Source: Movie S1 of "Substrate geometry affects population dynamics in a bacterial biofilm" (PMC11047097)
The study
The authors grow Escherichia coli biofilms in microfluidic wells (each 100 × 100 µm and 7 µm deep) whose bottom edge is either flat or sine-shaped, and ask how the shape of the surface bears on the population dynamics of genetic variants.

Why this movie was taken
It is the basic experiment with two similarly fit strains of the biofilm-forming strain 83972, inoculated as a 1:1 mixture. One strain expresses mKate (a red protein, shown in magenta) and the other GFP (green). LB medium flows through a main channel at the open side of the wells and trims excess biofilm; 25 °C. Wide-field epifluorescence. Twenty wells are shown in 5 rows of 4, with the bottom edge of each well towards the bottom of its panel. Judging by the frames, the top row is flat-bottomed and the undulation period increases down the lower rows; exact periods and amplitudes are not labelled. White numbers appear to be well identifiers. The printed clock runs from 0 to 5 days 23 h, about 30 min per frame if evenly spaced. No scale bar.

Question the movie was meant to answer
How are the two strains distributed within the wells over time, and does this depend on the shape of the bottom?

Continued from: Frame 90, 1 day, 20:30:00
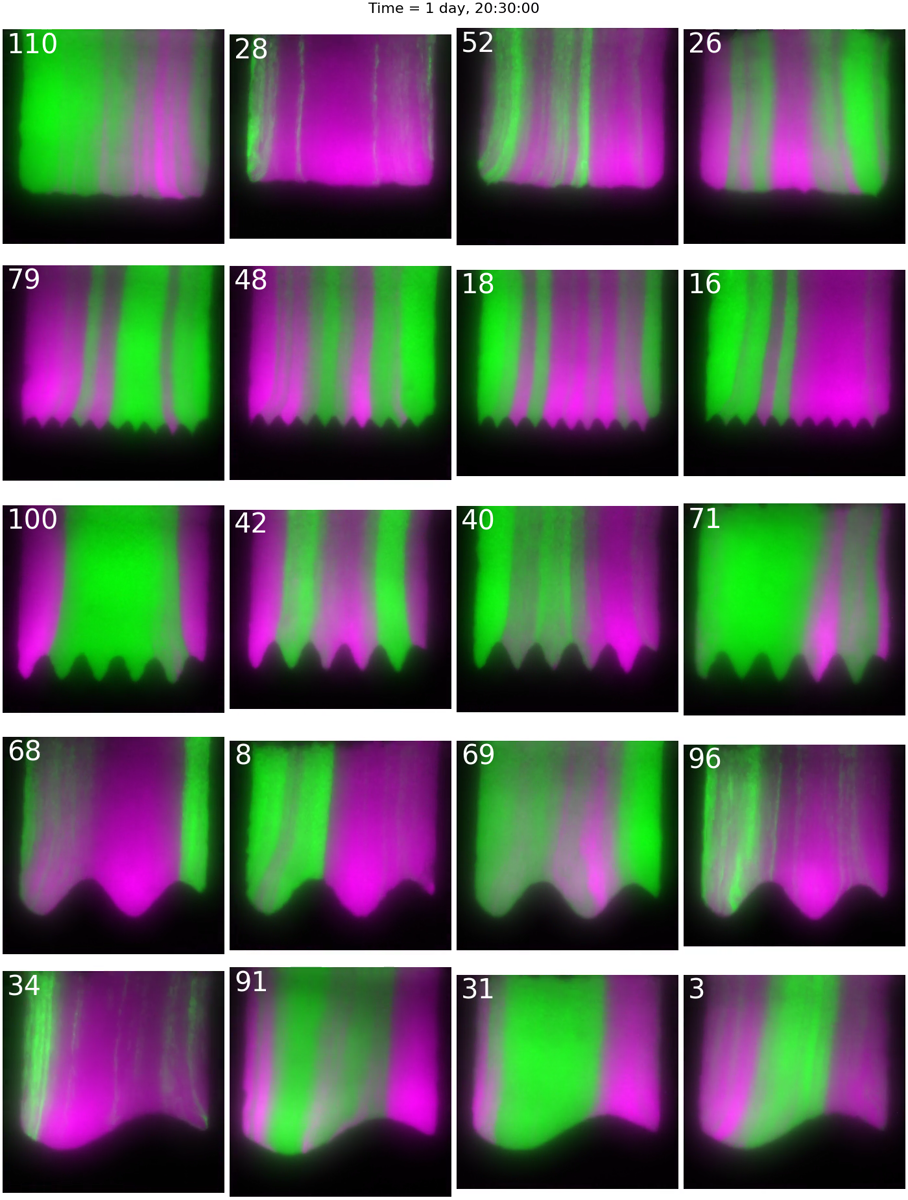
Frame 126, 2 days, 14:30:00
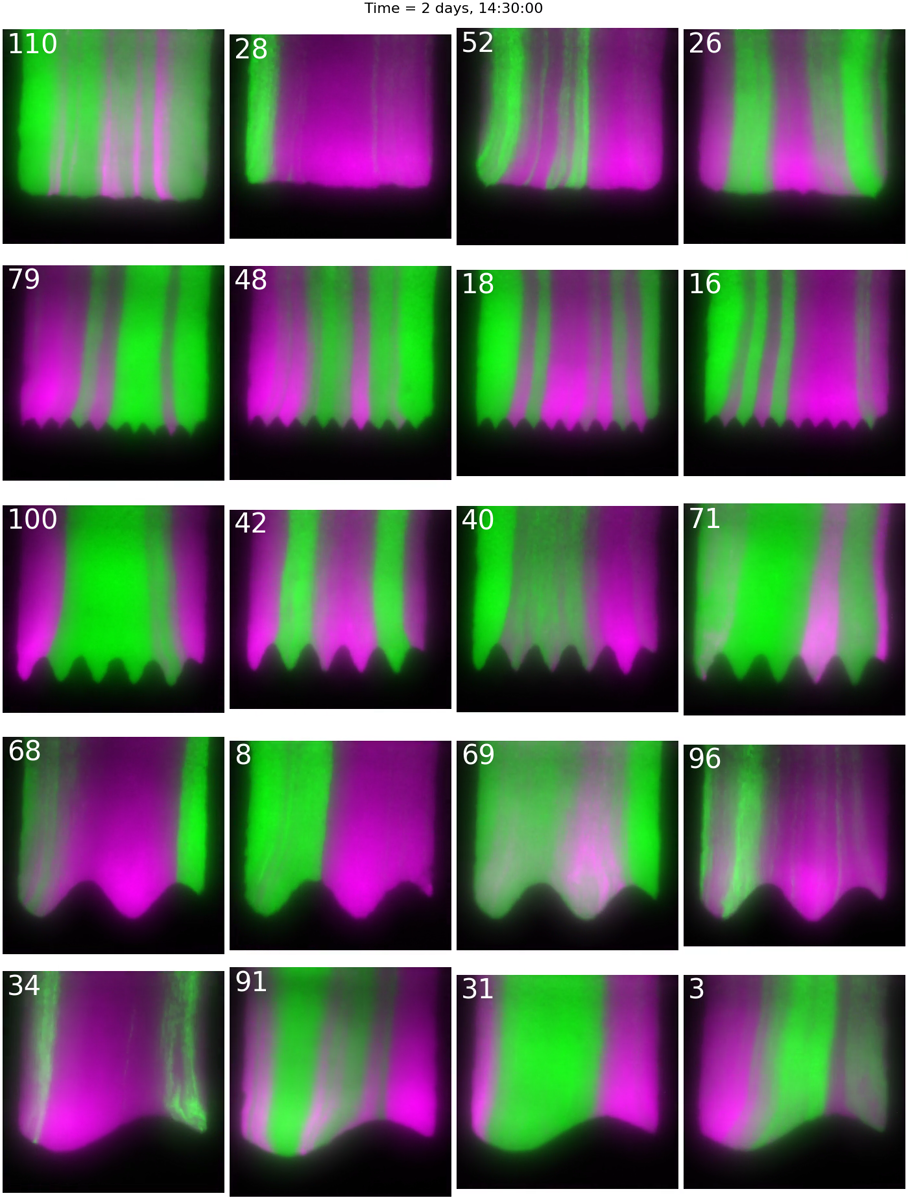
Coarsening turns out not to be one-way: minority chains held at the floor can re-emerge and rebuild columns, while borders at ridges scarcely move. In well 71, mixed chains appear in an outer pocket by about 2 days 8:30 and climb the side wall to the mouth, while the mKate plume broadens and becomes mixed. In well 100 mixed chains likewise replace GFP in an outer pocket and feed a strip to the mouth. Well 34's corner GFP streak thickens into folded chains, so buckling persists locally. In well 16, an mKate stripe splits the merged GFP; wide-field signal sums the 7 µm depth, so hidden chains probably survived there.

Turnover inside pockets continues. Well 69's flank mKate gives way to mixed chains spread across the pocket, well 3's mKate-rich corner becomes mixed, and mKate invades the outer flank of well 96's GFP pocket, yet its ridge border holds, as in well 8. Flat well 110 reorganizes most, its GFP block shrinking as mKate streaks multiply. Elsewhere purification continues: GFP strengthens in well 28's corner as interior streaks fade. Gains by either marker still suggest drift.

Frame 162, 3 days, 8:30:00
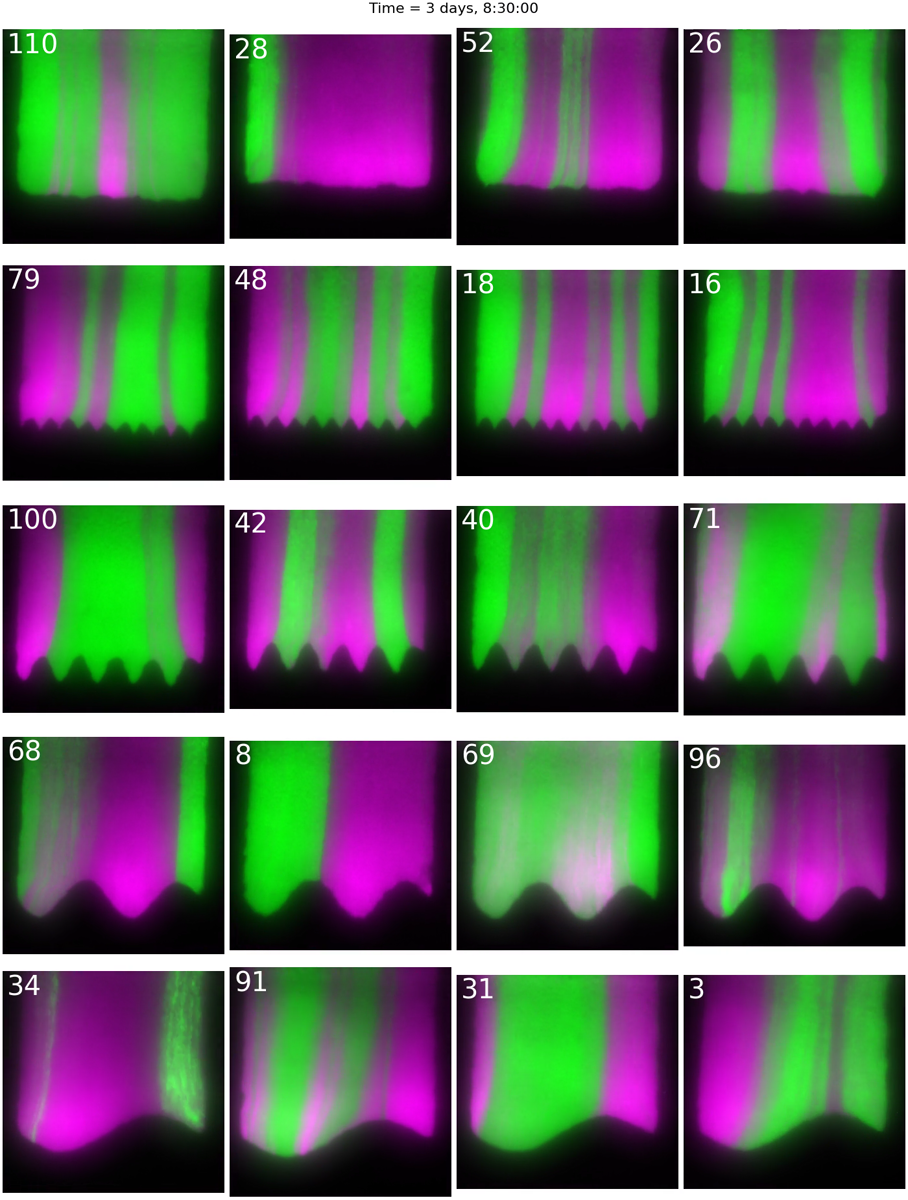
Founder turnover at the floor continues, and it is now mostly a loss of minor lineages: where no ridge separates neighbours, narrow columns fade or fuse into fewer broad ones. Flat well 110's mKate streaks give way to a single column by about 3 days 2:30, whether by merging or by loss of the others, and well 28's interior GFP streaks disappear. Finely undulated wells 79, 48 and 18 hardly change, and well 8's border stays at its ridge.

Pockets still change hands internally. In well 71, mKate brightens at an outer pocket tip by about 3 days 2:30 and its descendants fill that column to the mouth, while the inner mKate plume becomes mixed and narrower. In well 96, mKate takes more of the outer flank and the wall-side GFP streak goes, leaving a GFP column with its foot near the pocket tip. In well 3, GFP-rich chains replace the mixed corner population, leaving an mKate streak near the ridge crest.

Well 34's corner GFP folds largely comb out, while its opposite GFP column thins to a thread.

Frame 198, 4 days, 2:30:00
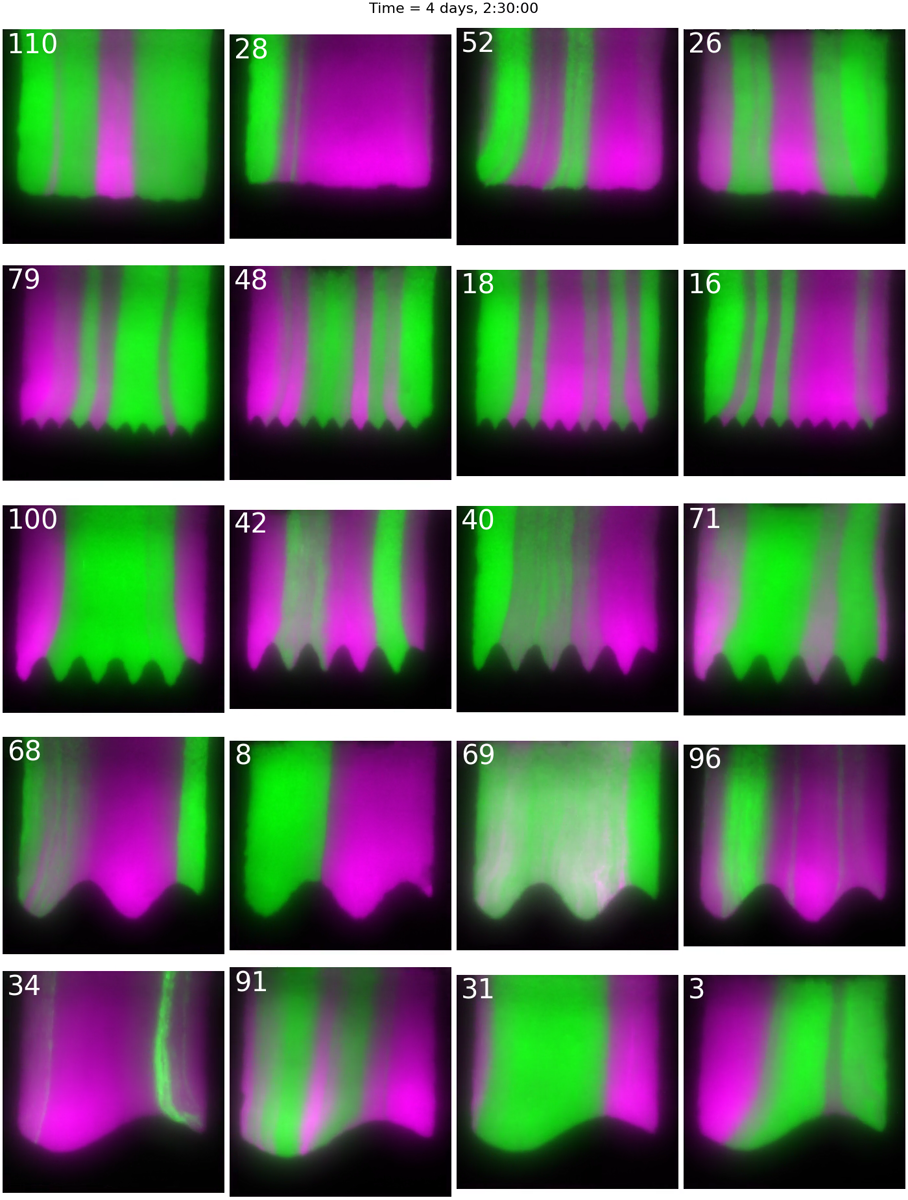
Turnover among floor founders now both purifies and remixes columns, while the outflow and most ridge borders stay unchanged. GFP displaces mixed chains in well 100's last mixed pocket and along well 31's mKate-edged wall, and flat well 52's fine GFP streaks give way to one broader column. Over the same hours, well 42's GFP column becomes mixed by about 3 days 20:30, and well 71's inner mKate plume turns mixed. Chains spreading from the adjacent mixed strip probably converted well 42, though a hidden minority beneath the GFP layer is possible.

Well 69's mKate-rich pocket loses its bias until both pockets look similarly mixed, with fine streaks; dense interleaving there may make sorting slow. In well 96, GFP shifts from the pocket tip up the inner flank and widens as mKate and mixed chains take the outer side, so the tip is no permanent refuge. Well 34's corner GFP contracts to a narrow, bent band that still reaches the mouth.

Borders in wells 8, 18 and 16 barely move, but flat well 110's mKate column also persists, so stability alone does not demonstrate ridge protection.

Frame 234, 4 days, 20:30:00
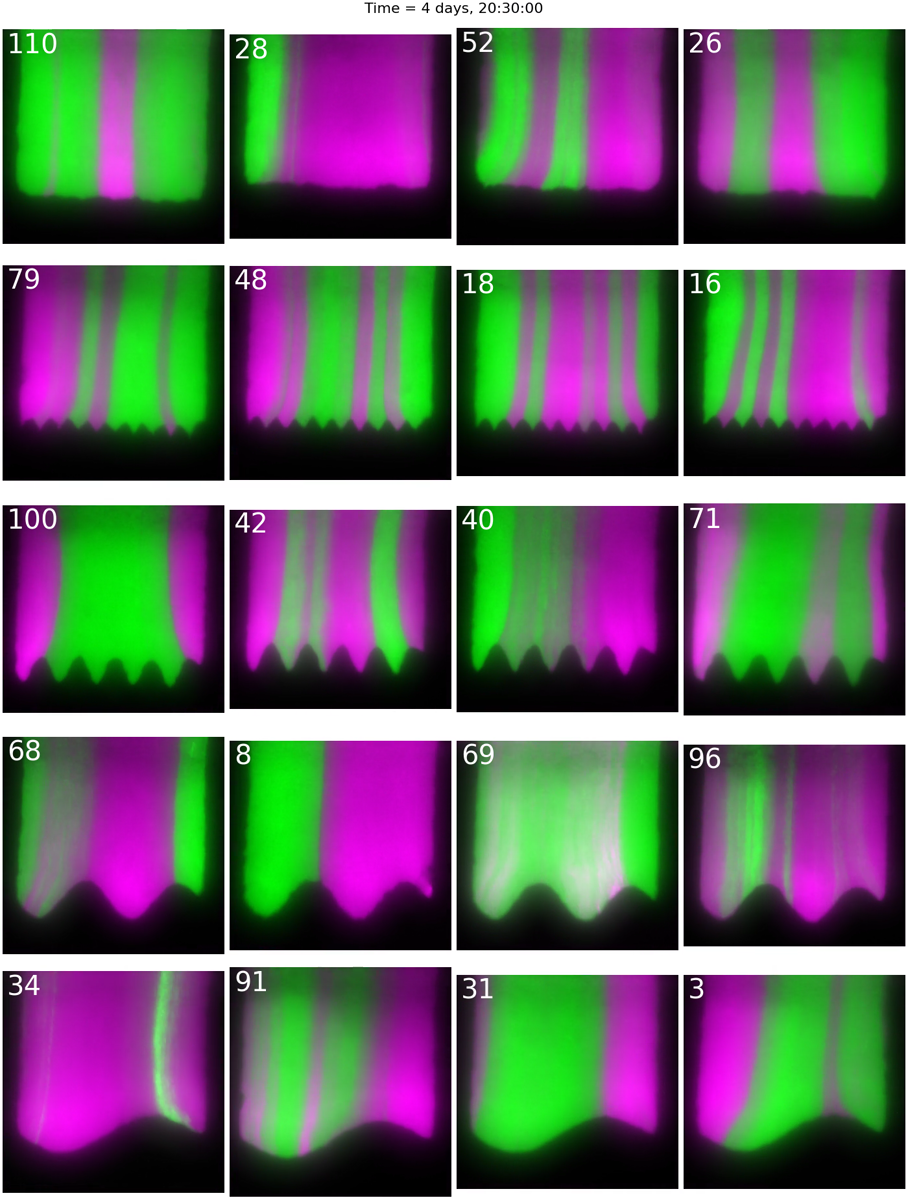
Founder turnover at the floor is now slow and local: lineages re-sort within or between neighbouring pockets while most column borders hold. Well 42's newly mixed column divides by about 4 days 11:30, as an mKate-rich stripe rises near the ridge between its two occupied pockets and leaves a narrower GFP-rich column on either side. That shows a mixed column can sort again, probably when a few chains at the ridge expand. In well 16, the mixed strip near the far wall turns GFP-rich, and well 26's wall-side mixed chains become mKate-rich, so gains still go to both markers, as drift predicts.

Sheltered lineages remain unsettled in well 96, where the GFP column breaks into streaks near the ridge as mixed chains spread, and another GFP streak strengthens just across the ridge. Well 34's corner GFP frays, then contracts to a thin band, so its foothold looks precarious.

Wells 8 and 18 barely change, but flat well 110 also keeps its mKate column.

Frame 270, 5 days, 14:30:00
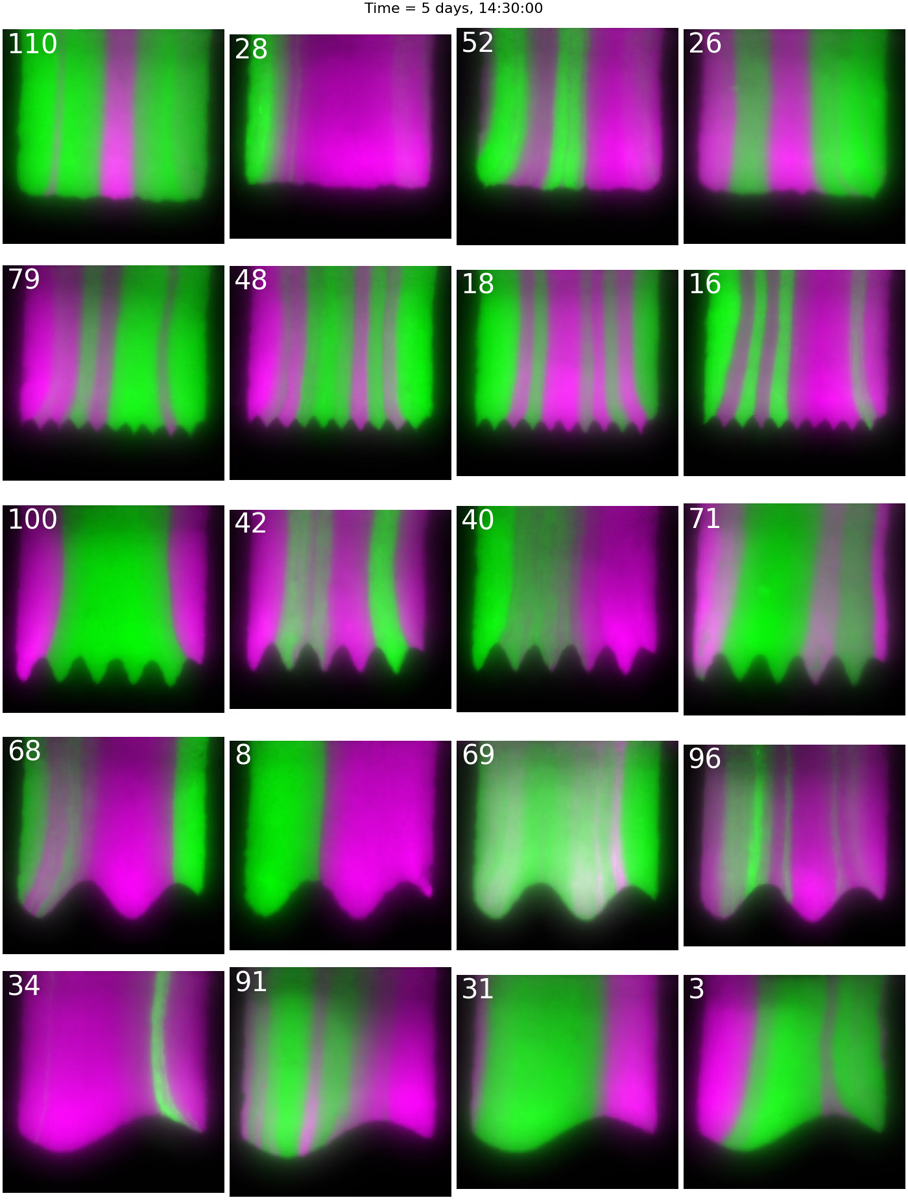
Lineages with a foothold on the floor now dictate nearly the whole pattern, and what turnover remains is mostly re-sorting inside mixed columns. Well 18 shows this directly: its channel-side edge is lost at about 5 days 8:30, and within half an hour growth from behind has refilled it with the same stripes. Most other wells have also lost their edge for a single time point at some stage, so cells at the mouth are quickly replaced and their loss does not change which lineages persist.

In well 68 the mixed column sorts into finer GFP- and mKate-rich stripes, and in well 69 an mKate streak strengthens on the flank of a mixed pocket, so a minority near the floor can still expand. Well 96's broken GFP column narrows to a single streak near the ridge as mixed chains hold its outer side. Well 42's mKate-rich stripe thins, so that re-sorting was not lasting, and well 34's faint GFP thread nearly fades.

Finely undulated wells 79, 48, 18 and 16 hold their stripes, consistent with pockets slowing exchange, though flat wells 110 and 26 are also steady.

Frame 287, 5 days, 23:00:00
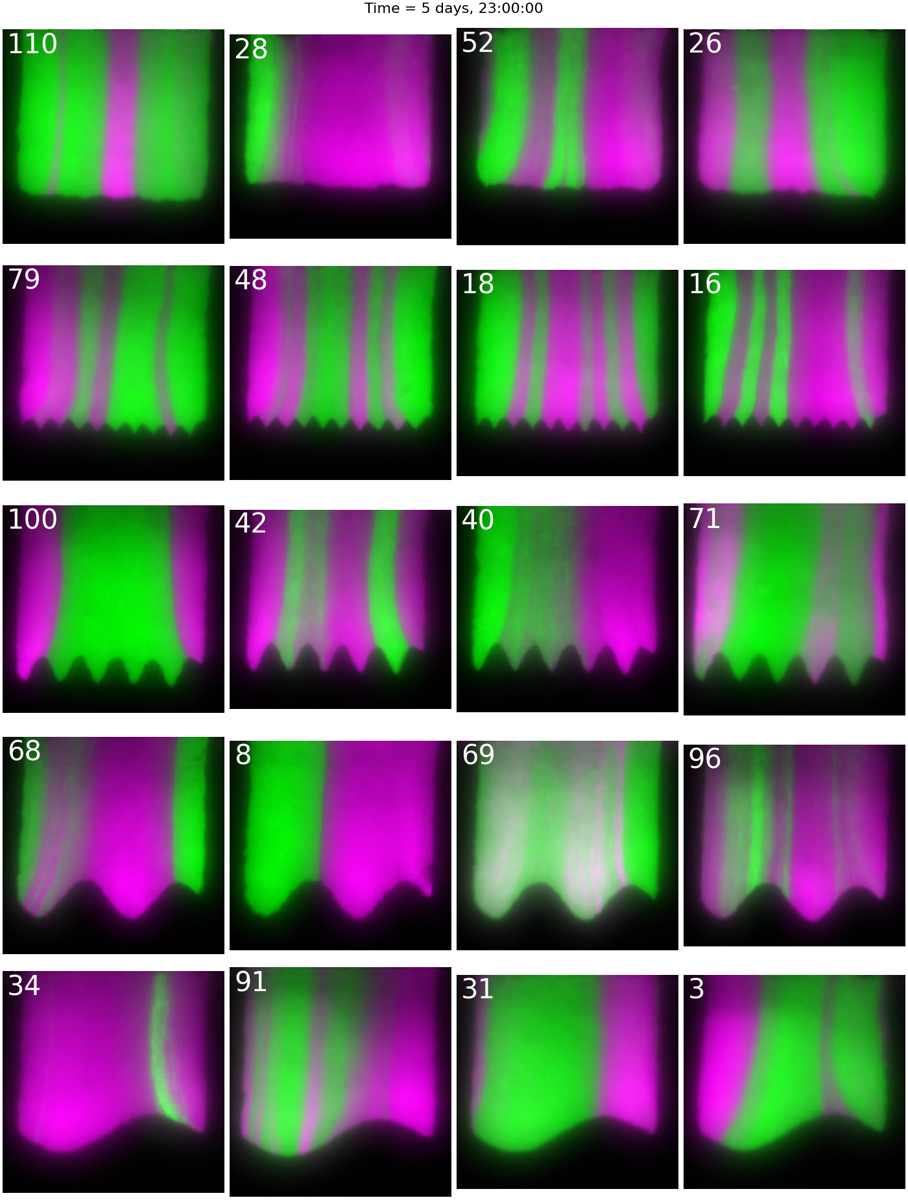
The system ends in a slow-turnover regime: chains growing at the floor still renew every column, and nearly all strain borders hold. What changes is mostly remixing. Well 42's inner GFP-rich column becomes mixed, fine mKate-bearing streaks split GFP in well 91's trough, and well 68's mixed column frays. In well 71, an mKate-rich patch swells at the base of a mixed pocket before its descendants reach the mouth, as expected if change starts near the floor. Flat wells also shift: a faint mixed streak enters well 26's broad GFP column, while the fine streaks already inside a GFP column of well 52 persist. Minority chains, perhaps hidden in depth, probably keep re-emerging.

Both strains persist in all twenty wells, as expected from slow drift. Finely undulated wells keep about six to nine stripes, against about three to six in flat wells and two to five in wells with wider pockets, so fine pockets probably preserve local lineages by slowing exchange across ridges. Remixed pockets and steady flat well 110 show that shelter is neither complete nor the only source of stability.

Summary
Both strains grow as cohesive chains in dead-end wells, where a packed population can expand only toward the channel. Floor cells therefore become ancestors of what lies ahead, while cells near the mouth are expelled, as in other one-exit channels, where the closed-end founder's progeny take over [PMC10718426]. Mixed single cells (0:00) became clonal chains by 3:30. Around 4:00–5:00 most wells lost cells and the rest drew into compact mats, so survivors and their positions set the founders. Regrowth, with roughly a one-hour doubling time, filled most wells by 6:00–7:00, and outflow began combing tangled chains into streaks. From 8:00 to 12:30 floor lineages replaced patches ahead of them, although mats buckled and some pockets emptied. By about 1 day 2:30 nearly all wells held straight columns rooted at the floor. Edges lost at the mouth later refilled within half an hour with the same stripes. Change came from slow turnover among floor founders: columns merged, remixed or re-sorted, with gains by either marker, as drift predicts. Both strains remained in every well at 5 days 23:00.

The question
The strains end as floor-to-mouth columns of one marker or a stable-looking mixture, in all wells, flat ones included. Shape appears to affect how many columns persist and where borders lie. At 5 days 23:00 finely undulated wells 79, 48, 18 and 16 keep about six to nine stripes, against about three to six in the flat wells and two to five with wider pockets; most of the fine-floor stripes were already present at 2 days 14:30. With wider pockets, borders often sit at ridges (wells 8, 100), but pockets still change hands (69, 71, 96). Distribution over time is answered clearly; shape dependence only partly, given overlapping stripe counts, four wells per row, unlabelled geometry, chance founding and steady flat well 110.

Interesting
First, the retreat at 4:00–5:00 struck before packing. In wells such as 28 and 69 the mat shrank with little loss of signal, which suggests compaction; in 110, 96 and 3 most cells left. Shear stripping loose chains is my favoured cause of loss, with moderate confidence, but it need not be a flow event: in a companion recording one well of four emptied alone between 9 and 10 h. Logging flow, and comparing constant with pulsed flow or an adhesin mutant, would separate these.

Second, mKate columns are brighter near the floor than near the mouth, about 1.3- to 1.9-fold in displayed signal, against about 1.1- to 1.5-fold for GFP, although well 31 shows no difference. Slower growth at the closed end could let a slowly maturing protein accumulate, while faster growth near the nutrients dilutes it. The gradient is clear, its cause uncertain; illumination, bleaching or display scaling could contribute. Swapping fluorophores and adding a growth-rate reporter would test it.

Third, some mixed columns persist for days (wells 40, 69), and minorities re-emerge in columns that looked pure (well 16). Chains may be layered through the 7 µm depth, hiding founders. This is plausible but unproven in wide-field; confocal stacks, or shallower wells, would test it.

